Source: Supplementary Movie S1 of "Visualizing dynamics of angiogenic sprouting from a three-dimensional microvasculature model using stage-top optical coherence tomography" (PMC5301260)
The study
The authors build single tubular microvessels from human umbilical vein endothelial cells (HUVECs) lining a needle-moulded channel in type I collagen gel, inside a PDMS device. They add VEGF, a growth factor used to stimulate angiogenesis, and test stage-top optical coherence tomography (OCT) as a way to follow live vessels in 3D.

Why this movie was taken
To follow one whole scanned length of vessel (2 mm), made with a 200 µm needle. Day 0 follows 2 days of pre-culture; VEGF is at 50 ng/mL (from the matching figure; not repeated in the movie caption). There is no stain or fluorescence: OCT detects scattered light, cells scatter strongly, and filtered cross-sections (2.56 µm voxels) are reconstructed in 3D. Grey is surface shading, not a marker; black is background or empty space. One panel, oblique view, with the near end cut open. The movie covers days 0–7 in 8 frames, probably one per day (not stated). No printed clock or scale bar.

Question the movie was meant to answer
Does the shape of the whole vessel change over a week with VEGF, and if so how, when and where?

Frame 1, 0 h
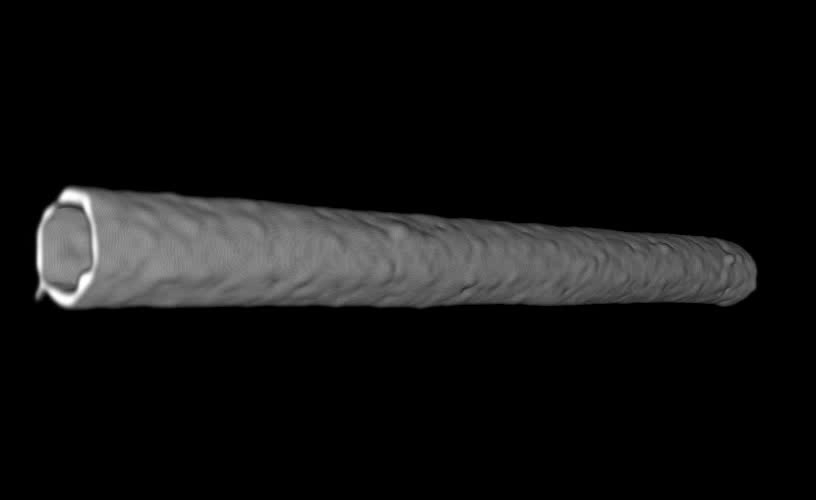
HUVECs here line a channel moulded in type I collagen, forming an endothelial monolayer around an open lumen, so the vessel is a parent tube without side branches. In such a lining, VE-cadherin junctions normally hold neighbouring cells together while integrins anchor them to the matrix. VEGF, acting mainly through VEGFR2, is known to loosen those junctions, promote survival and division, and turn some cells into protease-secreting, filopodia-bearing tip cells that invade the gel, followed by stalk cells; Notch signalling limits how many become tips. The experiment asks whether that programme reshapes the whole vessel over a week, and whether the response is scattered or spread along its length.

At day 0, after two days of pre-culture, the endothelium still keeps the cylindrical form of the needle. The cut end shows a continuous wall around a clear lumen, and the outer surface carries only shallow ripples, probably cell relief or the texture of the moulded collagen. The wall's uneven thickness may reflect locally piled cells, but OCT blur makes a thin monolayer look thicker. One short spur leaves the base of the cut rim; it could be an early protrusion or scattering collagen, and nothing comparable is evident along the rest of the vessel.

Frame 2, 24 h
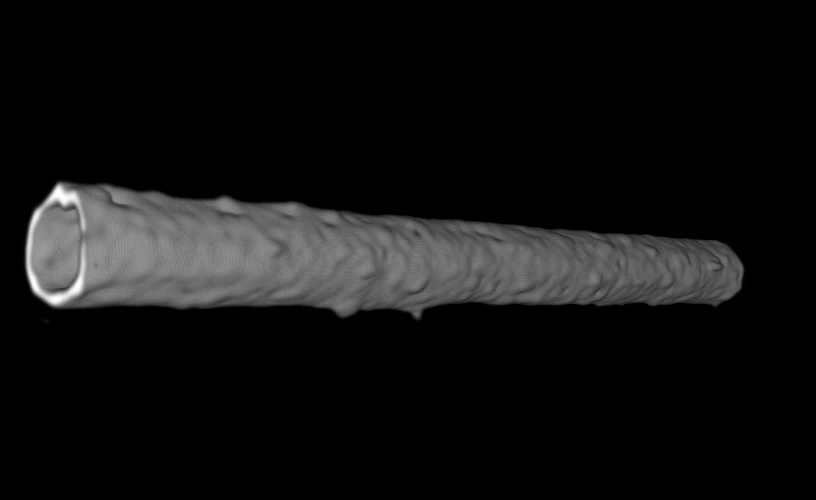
After the first day, the endothelium has begun to break its smooth outline at a few scattered points while the parent tube holds its form. Two small buds now project into the collagen from the underside of the middle stretch, and several low bumps rise along the top nearer the cut end. Each reaches only about a tenth of the vessel's width or less, roughly the scale of one or a few cells. They fit an early invasion step, in which VEGF-stimulated cells probably loosen their junctions, digest collagen locally and push outward. Their spacing would suit Notch-limited tip selection, but cell clumps or local gel deformation could look the same, so persistence will be the test.

The lumen stays open and the overall calibre is little changed, so there is no clear dilation or collapse. At the cut end the wall now peaks outward at the top. The day 0 spur is no longer attached, so it was either transient or outside this section, and is weak evidence for an early sprout.

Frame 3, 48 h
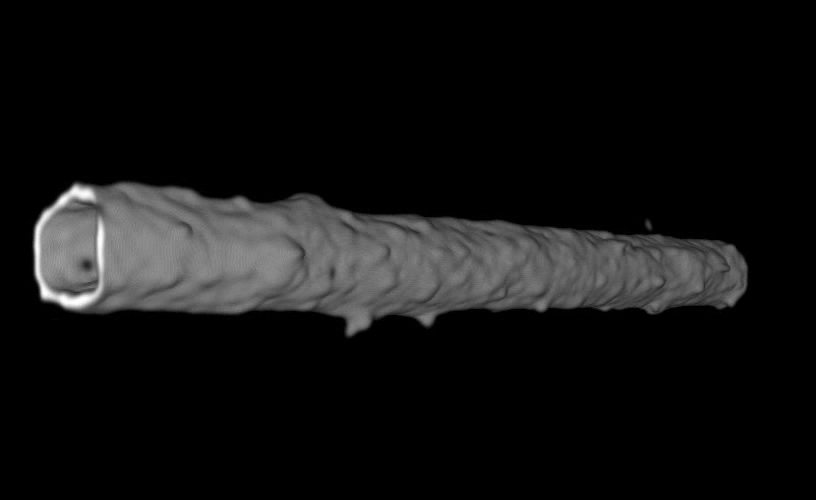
The endothelium is now extending some of its day 1 buds into the collagen while the parent tube stays intact. Both underside buds have persisted with nearly the same spacing, which favours true sprouts over passing clumps. The one nearer the cut end has roughly doubled its reach, to about a fifth of the local vessel width, and has an uneven, stubby end. Its neighbour has grown less, so they are advancing unequally. A leading cell probably digests and pulls on collagen while others follow, but migration and division cannot be separated here.

Smaller points now line the underside farther along, a bump on top has broadened, and the wall is more ridged, so activation looks scattered along the vessel. The parent tube itself is starting to widen slightly: its outline is about 7% broader than at the start over much of its length, after no change on the first day. So small a gain could still be cells piling on the wall, and the lumen at the cut end is only slightly taller, within a more angular rim. A dark pit in the inner wall could be the mouth of a sprout, a gap between cells or a surface-reconstruction hole. The isolated speck above the far part has no visible connection to the vessel.

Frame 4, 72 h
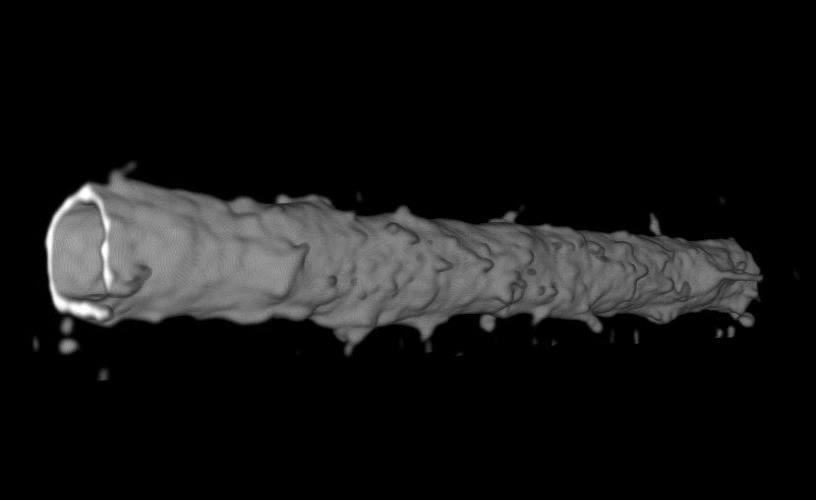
The endothelium has shifted from a few buds to sprouting along most of its length. Both underside buds persist and are joined by several new projections farther along, while slender processes now leave the top, including a thin, bent one near the cut end. More sites have started than existing sprouts have lengthened, so VEGF is probably still recruiting new invading cells, and activation is not confined to one side or end.

The speck I called unconnected at 48 h now has a spike from the wall at about the same place, so it was probably the tip of a sprout whose stalk was too thin to reconstruct. Some of the new isolated specks, mostly beneath the vessel, could likewise be sprout fragments, though migrating single cells or scatter noise also fit.

The parent tube is widening while it sprouts, to roughly 15% broader than at the start over most of its length, and its opening at the cut end is about a tenth taller. Cell division, spreading, or collagen being digested or pushed back could each do this. The cut wall is now interrupted low on the near side beside a curved outward fold, possibly a sprout base opening from the lumen, or a gap in the endothelium or the reconstruction. The earlier inner pit is no longer visible.

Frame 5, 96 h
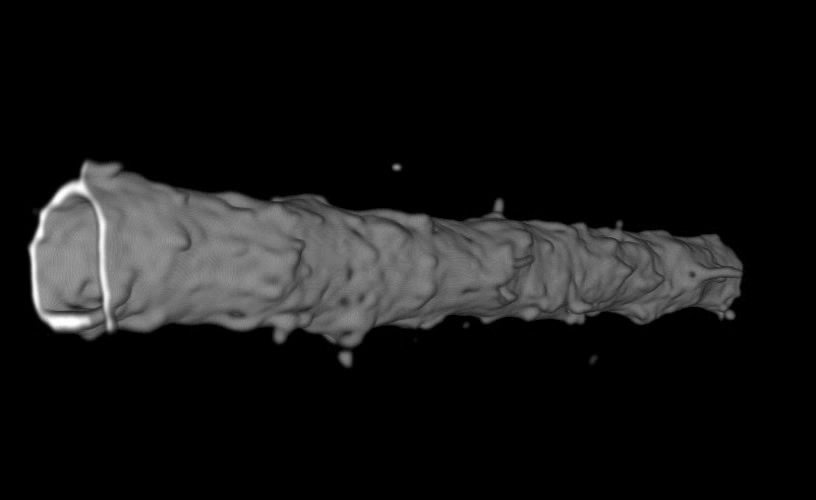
The endothelium is now widening the parent tube clearly, while yesterday's burst of sprouting has not carried forward evenly. The tube is about a quarter broader than at the start along much of its length, and the opening at the cut end is nearly a third taller, so the lumen itself is enlarging and not just its wall. In mouse muscle, VEGF enlarges vessels circumferentially through endothelial proliferation [PMC6208885]; here division, cell spreading and yielding collagen cannot be told apart.

A few sprout sites are thickening, while many slender processes have shortened or disappeared. On the underside, the leading sprout has a broader base with a separate body just below it, perhaps a tip joined by a stalk too thin to resolve, and a new short stub stands nearer the cut end. Its former neighbour and several projections farther along are reduced to low bumps. One spike on top persists, but the one nearer the far end is largely gone.

Retraction of unsupported protrusions would fit. But most of the specks beneath the vessel have faded too, so a weaker OCT signal may have dropped thin sprouts, and the loss is uncertain.

Near the cut end, the thin bent process is now a broad flap continuous with the rim, probably several cells wide. The low wall gap and fold persist in altered form, favouring a real opening or infolding over a one-day artefact.

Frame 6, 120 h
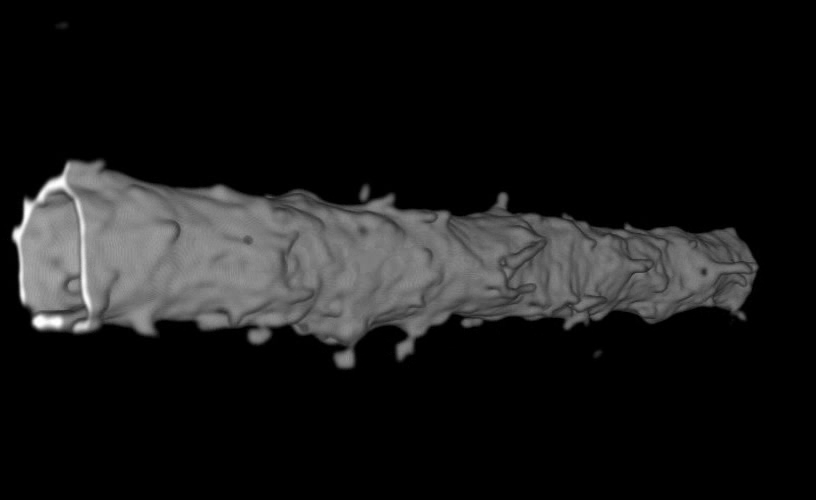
The endothelium has resumed outward growth, and sprouts again project from many sites along the vessel. On the underside, the leading sprout now runs through a narrow neck to a swollen end, which supports the 96 h guess that the separate body was its tip on a poorly resolved stalk. A clear new outgrowth stands just beyond it, probably near its former neighbour's site, and a pointed one has risen nearer the cut end. Between that point and the leading sprout, a small body lies just off the wall where a stub stood at 96 h, probably that sprout's tip. Recovery within a day at old sites suggests that some sprouts had only become hard to detect, though regrowth also fits.

The side wall farther along carries sharper, partly forked ridges, which could be sprouts seen face-on or wall folds. The longer-lived top spike persists, so some sites are stable.

At the cut end, the flap remains and small spikes leave the far rim. The floor has come away from the far wall and broken in two, with the smaller piece meeting the near wall. Local invasion or cell pulling could open such gaps, though weak OCT signal could too. The main lumen stays open, and the tube keeps the wider calibre it had reached by 96 h, with some further gain toward the far end.

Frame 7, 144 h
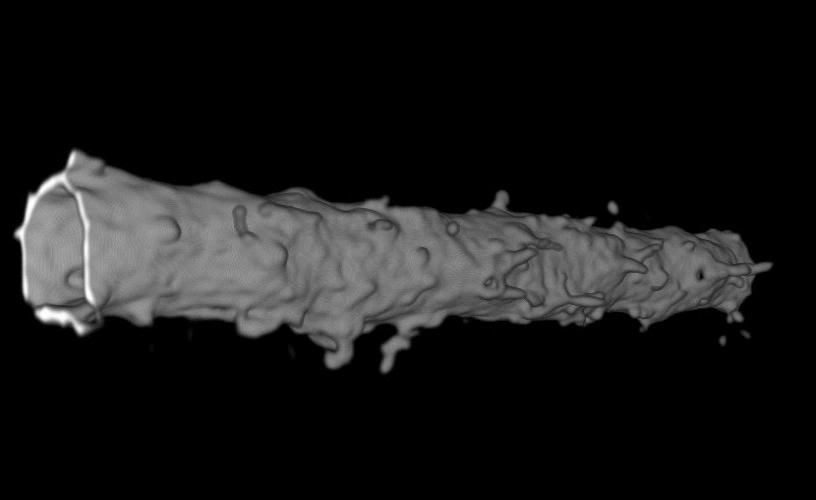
The endothelium is now putting more of its growth into lengthening and thickening established sprouts than into starting new ones. On the underside, the leading sprout's narrow neck has become a broad stalk with a hooked end, and the outgrowth beyond it has lengthened into an irregular, beaded strand with a wider base. Stalk cells following the tip, by migration, division or both, would thicken a sprout this way; whether either has a lumen cannot be told. The small body nearer the cut end has merged with a bulge of the wall, and the pointed sprout closest to that end is blunter, so advance remains unequal.

Rounded nubs, one rod-like, now stand out from the side wall, probably sprouts directed toward the viewer, and a process reaches past the far end. The long-lived top spike persists.

At the cut end, the two floor pieces have rejoined, though a gap remains beside the far wall, so part of the 120 h split was probably weak signal or has closed. The parent lumen keeps its calibre.

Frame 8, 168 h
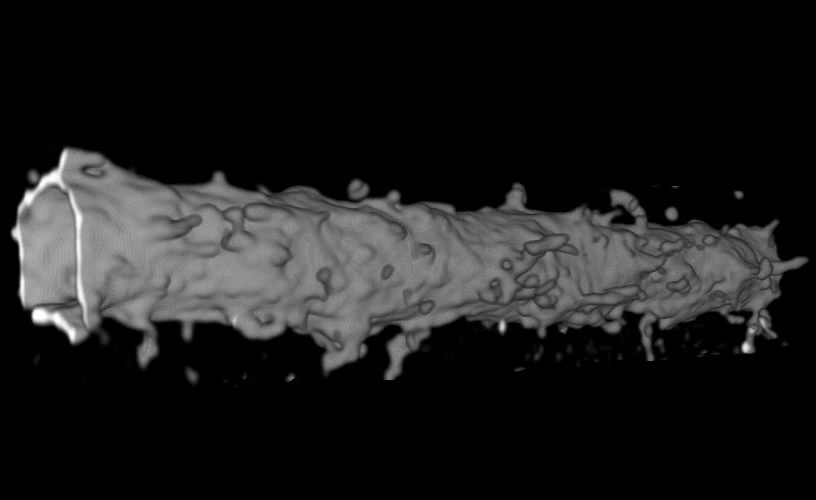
The endothelium is now extending sprouts along the whole vessel, with the sharpest gains at the far end and near the cut end. Low stubs on the underside in both regions have become slender stalks, and a curved, segmented process has risen from the top about where an isolated body lay at 144 h, so that body was probably part of this sprout. Such lengthening within a day fits a leading cell pulling through collagen with followers behind it. Background scatter is also stronger than the day before, so some thin stalks may simply have become detectable, and the fine specks below are probably partly noise.

Of the two oldest large underside sprouts, the leading one has a broad base and a slanting end within the scan. The one beyond it ends flat, level with stalks near the far end, so the scan boundary probably cuts these and their true reach may be greater. More nubs crowd the side wall, so the 144 h shift away from new sites did not last. The flap near the cut end now has an oval opening through it, perhaps where outgrowths have fused around a gap.

The parent lumen remains open and wide: the tube is now about 1.4 times its starting width and its opening at the cut end about a third taller. Over the week the endothelium changed shape in two ways, by scattered, uneven sprouting and by broadening of the whole tube. Without an untreated vessel here, VEGF's share is inferred.

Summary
HUVECs line a collagen channel as an open tube. VEGF is known to loosen junctions and let selected cells invade as tips, with followers forming the stalk. At 0 h the endothelium kept the needle's nearly smooth cylinder. By 24 h it had raised a few buds, and by 48 h two on the underside had persisted and lengthened unequally. Projections spread along most of the tube at 72 h. At 96 h many looked shorter or were missing, through retraction or lost OCT contrast. From 120 h outgrowth was again widespread; established sprouts thickened and lengthened by 144 h, and by 168 h stalks, nubs and ridges covered much of the wall.

The parent tube broadened along with the sprouting. Its width was unchanged at 24 h, about 7% greater at 48 h, 15% at 72 h, a quarter greater at 96 h, and about 1.4 times the starting width at 168 h, although vessel length changed little. The cut-end opening grew about a third taller, mostly by 96 h, so the lumen enlarged.

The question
The movie answers this partly. Yes, the whole vessel changes shape: a smooth cylinder (0 h) becomes an irregular, clearly wider tube bearing many sprouts (168 h). Buds begin at scattered sites (24–48 h), spread along the length by 72 h, fluctuate at 96 h, then recover and elaborate (120–168 h). The oldest large sprouts lie on the underside mid-length, with late gains near both ends. Broadening starts slightly at 48 h and is clear by 72–96 h, along the whole length. Side views of this vessel in companion Movies S2 and S3 (days 0 and 7) show it too, so it is not an effect of one viewing angle. With one vessel, no untreated control and no cell labels, the movie cannot show that VEGF caused the changes, or separate migration from division.

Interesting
First, the parent tube broadens while sprouting. Endothelial proliferation, cell spreading, collagen digestion or gel creep could explain it; in mouse muscle, VEGF enlarges vessels through endothelial proliferation before they split [PMC6208885]. I am confident of the widening, unsure of its cause. A 200 µm vessel segment in Movie S5 also roughly doubles its lumen outline over the week. Measure lumen area in OCT cross-sections with and without VEGF, adding EdU labelling or an MMP inhibitor.

Second, sprouts have unequal fates: the leading underside sprout and one top spike persist, while others fade at 96 h and some sites regrow. This could reflect tip-cell competition or local collagen differences. I am fairly sure of persistence, less sure of true retraction, because background scatter fell at 96 h too. Image mosaic-labelled HUVECs hourly, with and without Notch inhibition.

Third, at 168 h the flap near the cut end has an oval opening right through it, seen in side view in Movie S3, and some wall ridges look looped. Movie S5 shows similar openings at sprout bases late in the week. Outgrowths may be fusing around gaps, but a thin or weakly scattering patch could drop out the same way; I am fairly sure of the opening, not of its cause. Stain VE-cadherin and podocalyxin for confocal imaging, and perfuse fluorescent dextran to test for connected lumens.

